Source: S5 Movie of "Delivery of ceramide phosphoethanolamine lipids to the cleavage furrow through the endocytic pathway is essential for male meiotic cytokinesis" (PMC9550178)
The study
The authors examine what ceramide phosphoethanolamine (CPE), the fly analog of sphingomyelin, does in spermatogenesis. They compare control flies, cpes mutants (lacking the enzyme that makes CPE) and rescued flies, filming living spermatocyte cysts released from dissected testes into insect culture medium.

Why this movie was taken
It is the control for the PI(4,5)P2 reporter series. It shows an intact control cyst (spermatocytes enclosed by somatic cyst cells) in meiosis I. Green: PLCδ-PH-EGFP, driven by Tub-Gal4, which binds the lipid PI(4,5)P2 at the plasma membrane. Red/orange: Feo-mCherry (Ubi-p63E promoter), a microtubule cross-linking protein used to mark the central spindle; in interphase it is in the nucleus. Single panel, 3D view of a spinning disk confocal stack (methods: about 80 slices, 0.5 µm apart, every 2 min). The printed clock runs from 0 to about 70 min. Scale bar 10 µm.

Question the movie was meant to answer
Where is the PI(4,5)P2 reporter in control spermatocytes during meiosis I cytokinesis, and how do the plasma membrane and central spindle behave?

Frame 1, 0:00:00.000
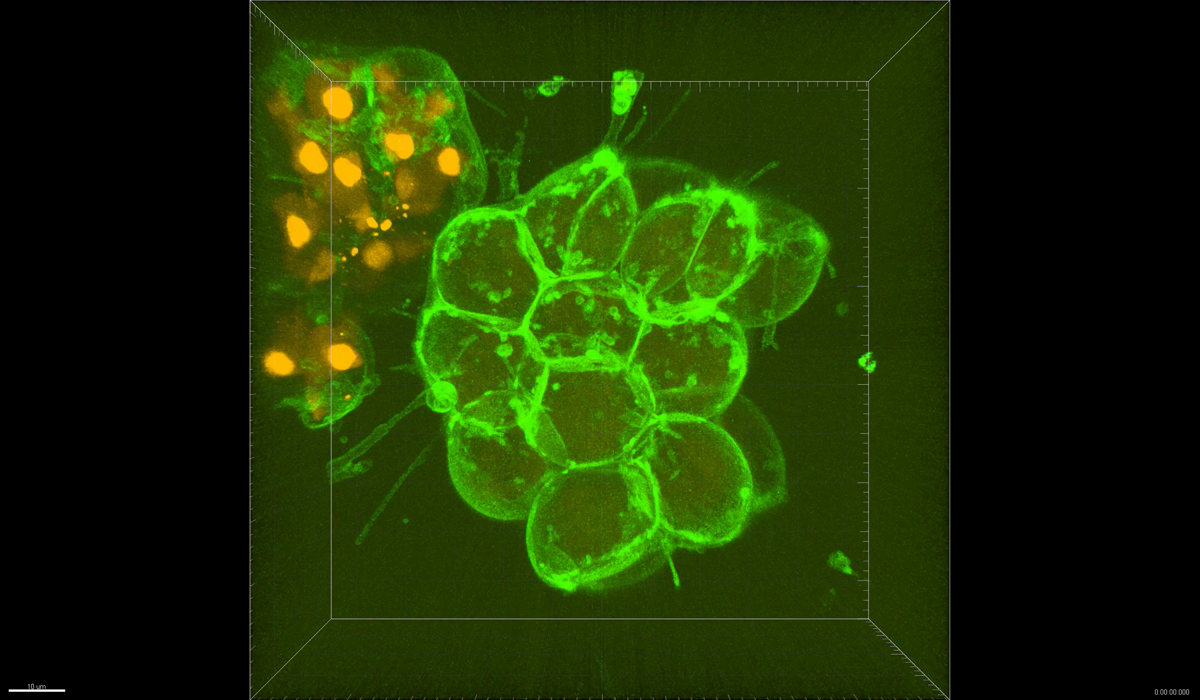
This cyst is a family of sister primary spermatocytes, normally 16, which divide in synchrony inside an envelope of two somatic cyst cells. In meiosis I each large cell must segregate its homologs and then furrow. PI(4,5)P2 in the plasma membrane helps anchor and regulate the actomyosin ring, while antiparallel microtubules, crosslinked by Feo, form the central spindle that helps position and sustain ingression. In fly spermatocytes the furrow stops short of abscission, leaving ring canals that connect the sisters. This control sets the normal pattern against which loss of CPE can be judged.

The spermatocytes now appear to have entered division but not yet reached anaphase. Their Feo is faint and spread through the cell, with no bright nucleus and no midzone band, whereas the neighbouring cells hold Feo in compact, bright nuclei, as in interphase. Probably the nuclear envelope has become permeable and released Feo; in fly spermatocytes it becomes highly fenestrated rather than breaking down [PMC8870657]. The PLCδ-PH reporter outlines every cell, so PI(4,5)P2 is concentrated at the plasma membrane; it is strongest where cells abut, partly because membranes overlap there in this projection. It also marks small rings and clumps, which may be internal vesicles or surface folds, and thin processes outside the cyst, possibly from cyst cells. A larger sphere, about 5 µm across with smaller rings inside, sits at the outer margin of the left cell. No cell shows a furrow yet.

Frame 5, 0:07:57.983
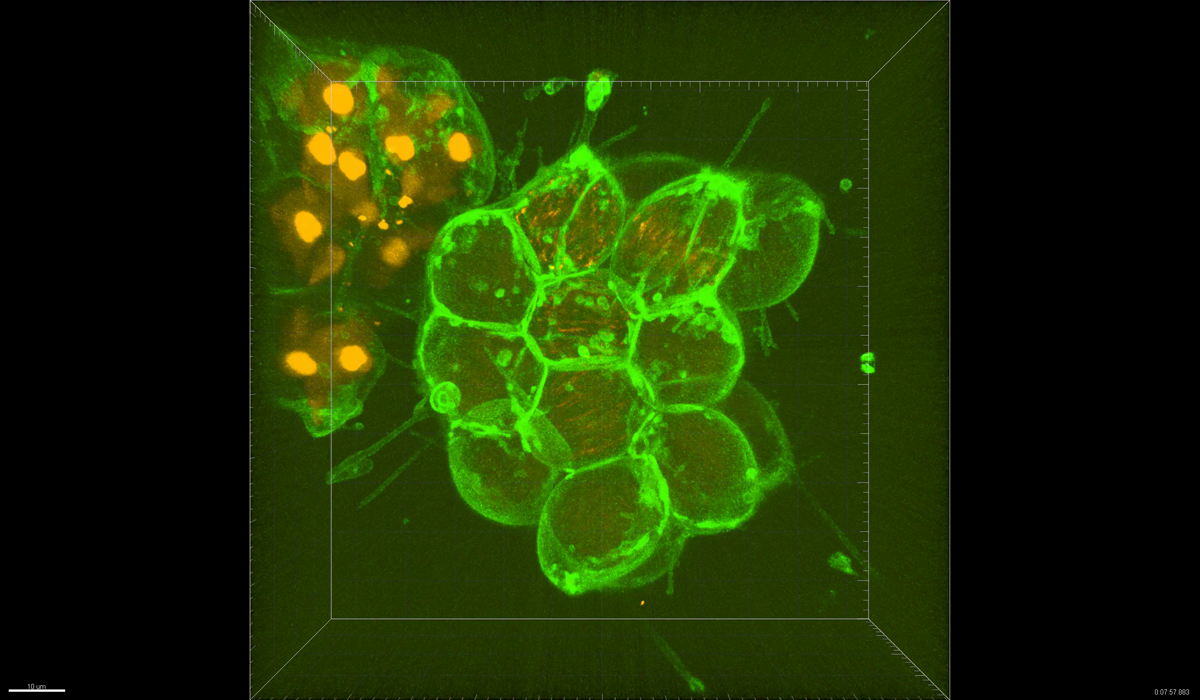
Some spermatocytes are now probably entering anaphase, because their Feo has begun to move from the cytoplasm onto microtubules. Until about 4 minutes Feo stays diffuse. Faint streaks appear near 6 minutes, and by 8 minutes roughly parallel fibres run through several adjoining cells in the upper and central cyst, while the outer and lower sisters still show only diffuse Feo. Anaphase is therefore spreading through the cyst with a lag of at least a few minutes. Sisters share cytoplasm through ring canals, so the switch may pass between neighbours.

In other cells, Cdk1 phosphorylation restrains the Feo homolog PRC1 until cyclin B is destroyed, when it can crosslink antiparallel microtubules; the same release would explain this sudden recruitment. The fibres are still scattered rather than gathered into a midzone band, so the central spindle is only starting to assemble. PLCδ-PH still outlines unfurrowed membranes, so PI(4,5)P2 is in place before ingression. The neighbouring cells keep nuclear Feo, as expected of interphase.

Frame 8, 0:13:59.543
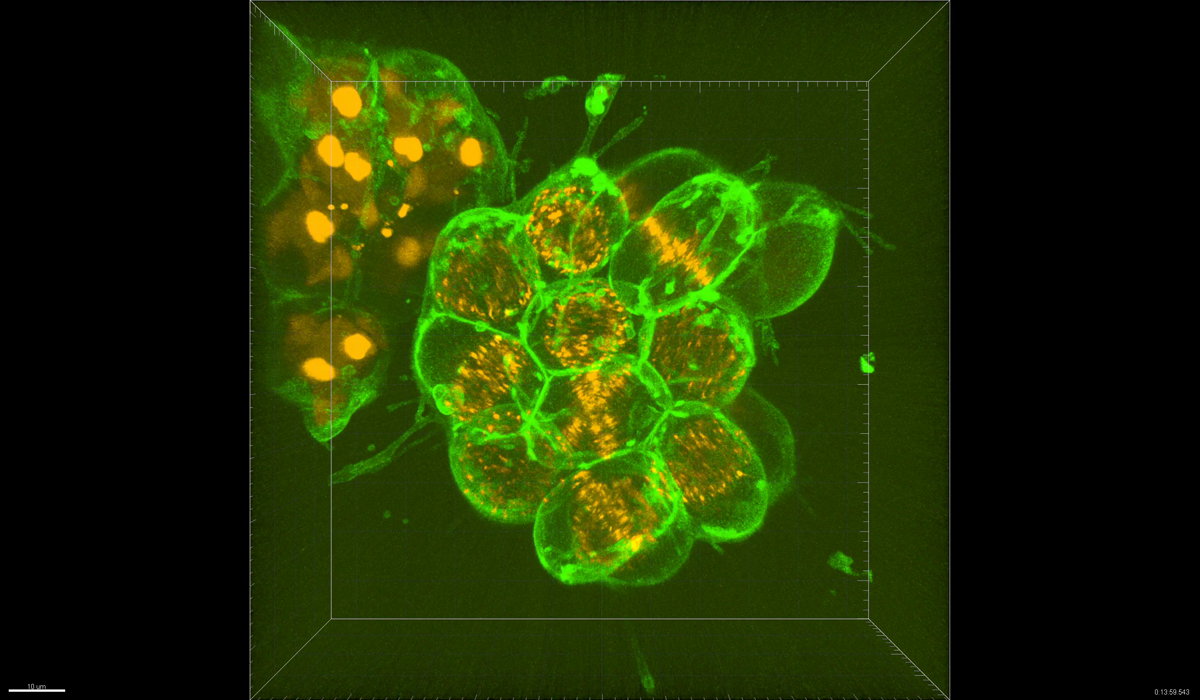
Antiparallel microtubules are being sorted into central spindles, and anaphase has spread through most of the cyst. The upper-right spermatocyte leads: its scattered Feo fibres become a row of short parallel segments by about 10 minutes, then a dense band across the cell at 14. A fainter Feo patch beyond its outline, under a separate membrane arc, is probably the midzone of a deeper sister. Midzone segments in the central region follow two to four minutes later, and by 14 minutes they form two crossing bands, suggesting two sisters stacked in depth. The outer sisters, diffuse at 8 minutes, now carry Feo fibres too. At least one far-right cell remains diffuse.

Feo probably accumulates where plus ends overlap. In other cells, kinesin-4 partners of PRC1 help confine these overlaps to the midzone, and Feo binds the fly kinesin-4 Klp3A [PMC1894651], which could explain why long streaks become short, bright segments. The upper cell and the one below it show puncta in a disc with a bright rim, probably a midzone seen nearly end-on, with many bundles near the cortex where they could signal to the future furrow.

PLCδ-PH stays around the whole cell outline, without clear equatorial enrichment or a definite furrow, so midzone assembly precedes visible ingression.

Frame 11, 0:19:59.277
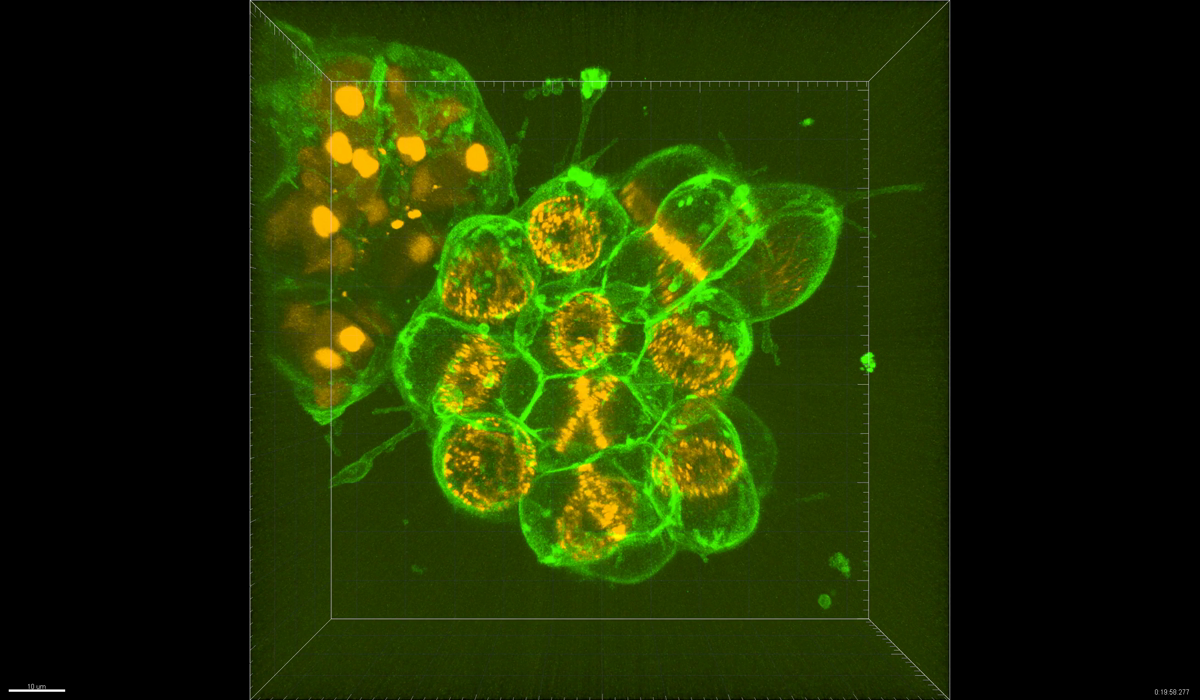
The central spindles are compacting, and the leading cells are probably starting to furrow. In the upper-right spermatocyte, Feo's loose palisade tightens by 18 minutes into a dense, narrow bar, consistent with antiparallel overlaps being aligned and shortened. The bar also shortens across the cell from about 16 to 14 µm, and the membrane bends inward at its ends, suggesting early ingression.

Sisters seen nearly end-on show Feo puncta concentrating into rings with sparser centres. The upper-central ring narrows visibly, as expected if a constricting cortex gathers the bundles inward. Work on fly spermatocytes distinguishes peripheral from interior spindle microtubules [PMC8870657]; the bright rims are probably the peripheral set, placed to guide the furrow. The central bands sharpen into an X of two straight arms. A single tilted ring would look like an ellipse, so these are more likely two side-on midzones in sisters lying at different depths.

The far-right cell, diffuse at 14 minutes, now has faint Feo streaks, extending the lag across the cyst. It appears to lie against the leader, so contact alone does not pass on the switch promptly. PLCδ-PH remains continuous around the membrane, including beside the midzones, without clear equatorial enrichment, so PI(4,5)P2 is retained as furrowing begins.

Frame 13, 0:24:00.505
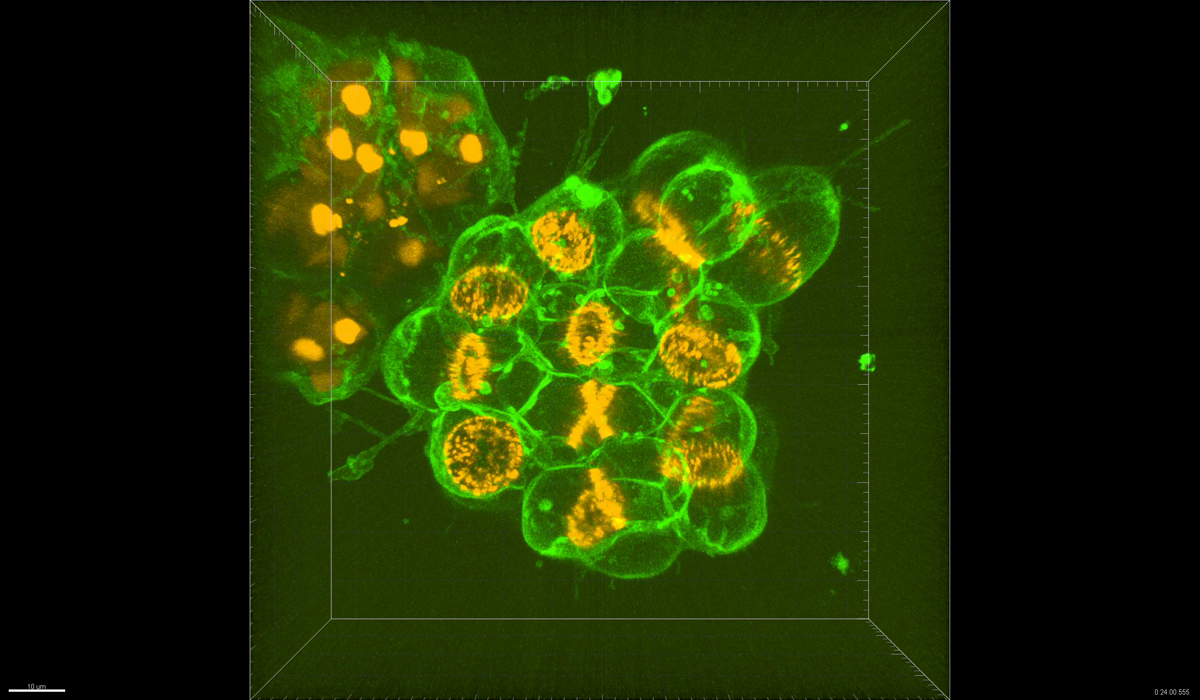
Constriction is now spreading beyond the leading cell, with central spindles narrowing in most sisters. The Feo rings seen nearly end-on contract together. The lower-left ring stays near 16 µm until about 22 minutes, then narrows to about 14 µm and draws away from the cell outline, while the upper-central and central rings have already shrunk to about 11 µm. An actomyosin ring pulling the membrane inward and gathering the attached bundles would explain this. Some of the change could be bundle compaction or tilting, especially in the left cell, whose broad array becomes a slim band.

In the upper-right cell, the future daughters bulge on either side of the Feo bar, supporting the earlier reading of furrowing. A deeper sister's midzone now overlaps the upper end of that bar, so the bar looks longer although its own cell is furrowing. The far-right laggard has turned its faint streaks into a row of short segments at 22-24 minutes, the stage the leader reached at about 10 minutes.

PLCδ-PH remains continuous over the changing surfaces without obvious furrow enrichment, so the membrane keeps its PI(4,5)P2 as ingression proceeds. Small PLCδ-PH rings beside some midzones may be vesicles or folds.

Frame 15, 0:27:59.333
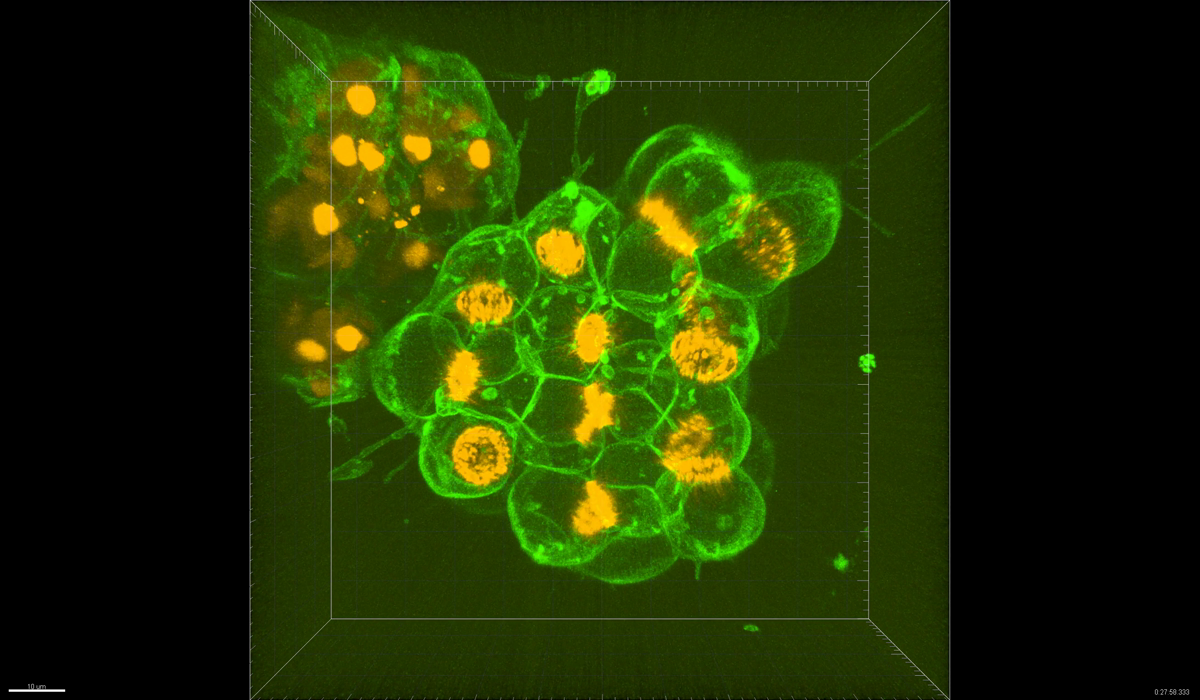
Cytokinesis is now well under way in most sisters, and ring closure is steady. The lower-left Feo ring, seen nearly end-on, shrinks from about 14 to 10.5 µm, or 0.8 µm per minute, a pace similar to that of its first contraction, while the cell outline stays broad. This points to real constriction rather than cell shrinkage, probably by an actomyosin ring drawing the peripheral bundles inward.

The upper-central and central rings lose their open middles and become dense discs, as expected if peripheral bundles are pushed toward interior ones; in fly spermatocytes the two populations coalesce once ingression begins [PMC8870657]. The arms of the central X shorten together and merge in the projection, without opening into a ring, which fits two overlapping sisters constricting in parallel. In the left and upper-right cells, the membrane notches inward at the ends of the Feo band, between rounding daughters.

The right-hand sisters still have looser arrays, and the far-right laggard is only compacting its segments. PLCδ-PH follows the membrane into the clefts at about the brightness of the free surface, so PI(4,5)P2 is maintained on the ingressing surface.

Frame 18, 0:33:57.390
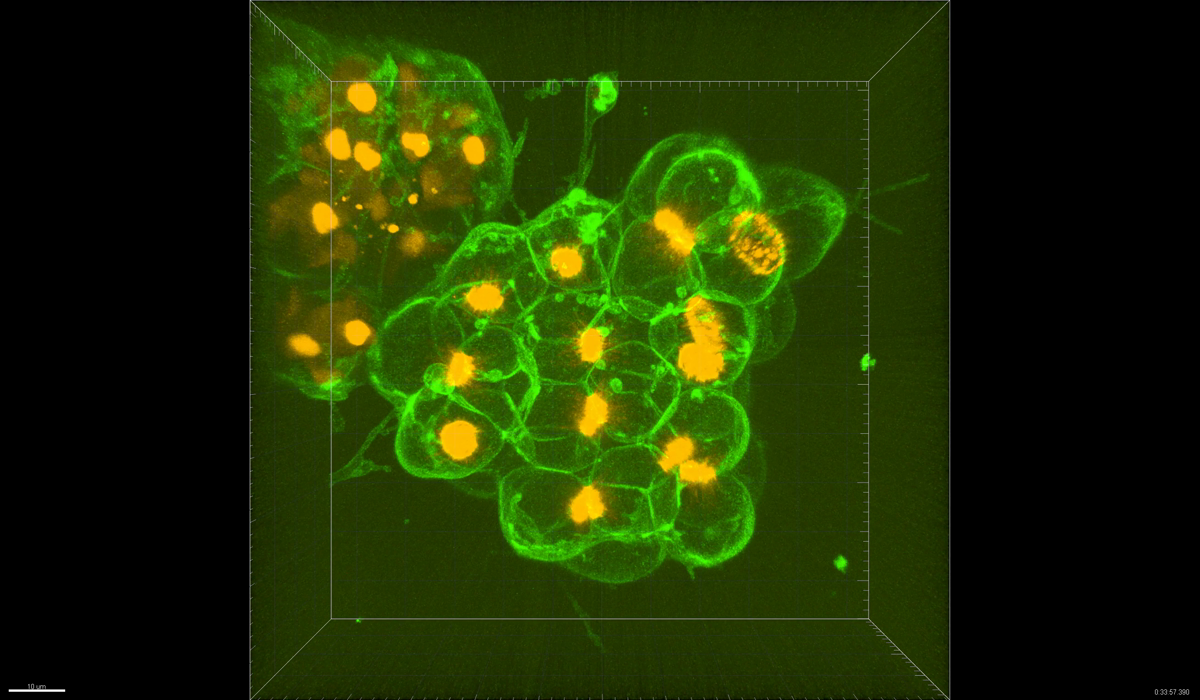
Most sisters are now in late furrow ingression, with each central spindle gathered into a compact plug between the future daughters. The lower-left Feo ring, seen nearly end-on, fills in and shrinks from about 10.5 to 7 µm, and the upper-central disc from about 8.5 to 6 µm. The lower-left ring slows by roughly half from about 30 minutes, and the upper-central disc slows more gradually, perhaps because packed microtubules resist the actomyosin ring; neither has stopped. Fine Feo-bearing fibres fringe both faces of the plugs, probably bundle ends flanking the overlap.

The right-hand sisters repeat the sequence: one open ring becomes a solid disc, and the lower pair becomes two short bars. The far-right laggard has only now organised its segments into a ring of puncta, so the lag persists.

PLCδ-PH stays continuous around the daughters and in the clefts, without clear furrow enrichment. The PLCδ-PH-lined sphere beside the left cell's midzone is the one present since the start, still about 5 µm across and only easier to see as the midzone narrows. It is therefore not a bleb raised by this furrow, and may be a large vesicle or a cell fragment.

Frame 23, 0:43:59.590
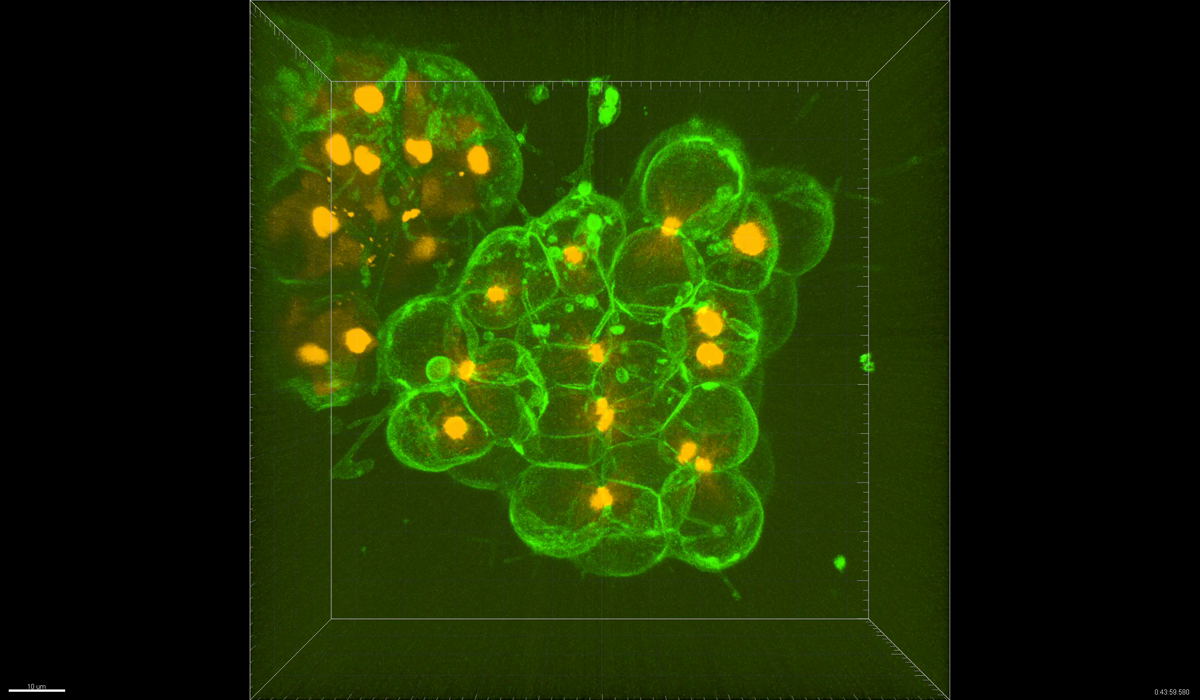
The leading sisters are nearing the end of furrow ingression, while the laggard goes through its main constriction. In the upper-right pair, the overlapping Feo midzones shorten together from about 10 to 4 µm and separate into two adjoining plugs between rounded daughters. The central pair, whose bands formed the X, likewise resolves into two plugs, confirming two stacked sisters. The lower-left disc narrows only from about 7 to 4.5 µm over ten minutes, well below its earlier rate, supporting a slowdown late in ingression. Complete arrest is not yet shown, nor is any abscission. The far-right laggard closes its open array of puncta into a solid disc, roughly 10 to 6 µm across.

Faint Feo-bearing fibres now fan from several plugs into both daughters, probably bundles pinched at the overlap. The daughters have no bright nuclear Feo, so the return to an interphase-like pattern is not yet visible.

PLCδ-PH still lines the daughters and clefts, so PI(4,5)P2 persists through late ingression. The long-lived sphere by the left cell now stands clear of the narrowed midzone as a smooth ball, slightly smaller than before.

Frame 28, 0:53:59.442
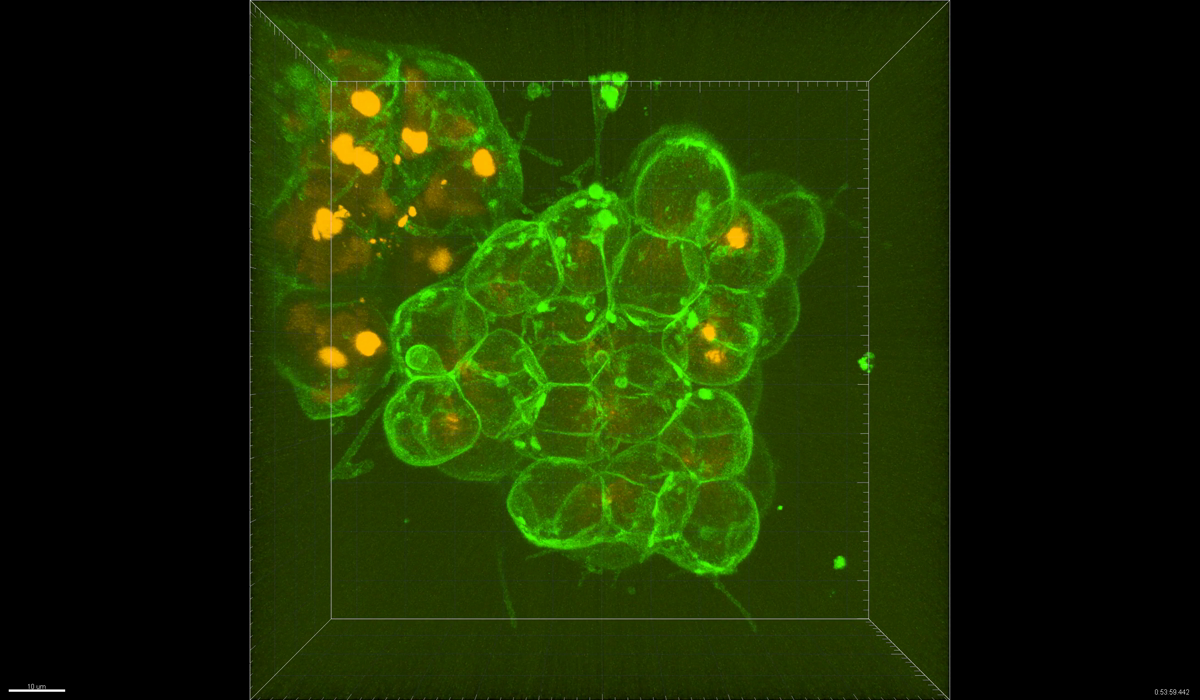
The leading sisters are dismantling their central spindles as meiosis I cytokinesis ends. At 46 minutes 16 separate Feo plugs can be counted, one for each sister expected in a complete cyst. The plugs then shrink, fray into short streaks and fade, roughly in the order in which the cells divided: the upper-right leaders are almost clear by 50 minutes and the lower-left disc breaks up by 52, while the far-right laggard keeps a bright plug, narrowed from about 6 to 4 µm. Bleaching alone cannot explain this, because the laggard's plug and neighbouring interphase nuclei stay bright. Probably the crosslinked overlaps come apart and Feo disperses or is degraded. No bright nuclear Feo has appeared in the daughters.

The daughters stay rounded and partitioned by PLCδ-PH-lined membrane, with no furrow regression, so the partitions outlast the midzone that helped build them. That fits stabilised ring canals, although the openings cannot be resolved; a small PLCδ-PH loop near the central midzone could be a canal or a vesicle. PI(4,5)P2 remains at the surface. A sleeve of membrane now runs from the left cell's cleft around the old sphere, so the sphere may be wrapped by, or attached to, the new surface.

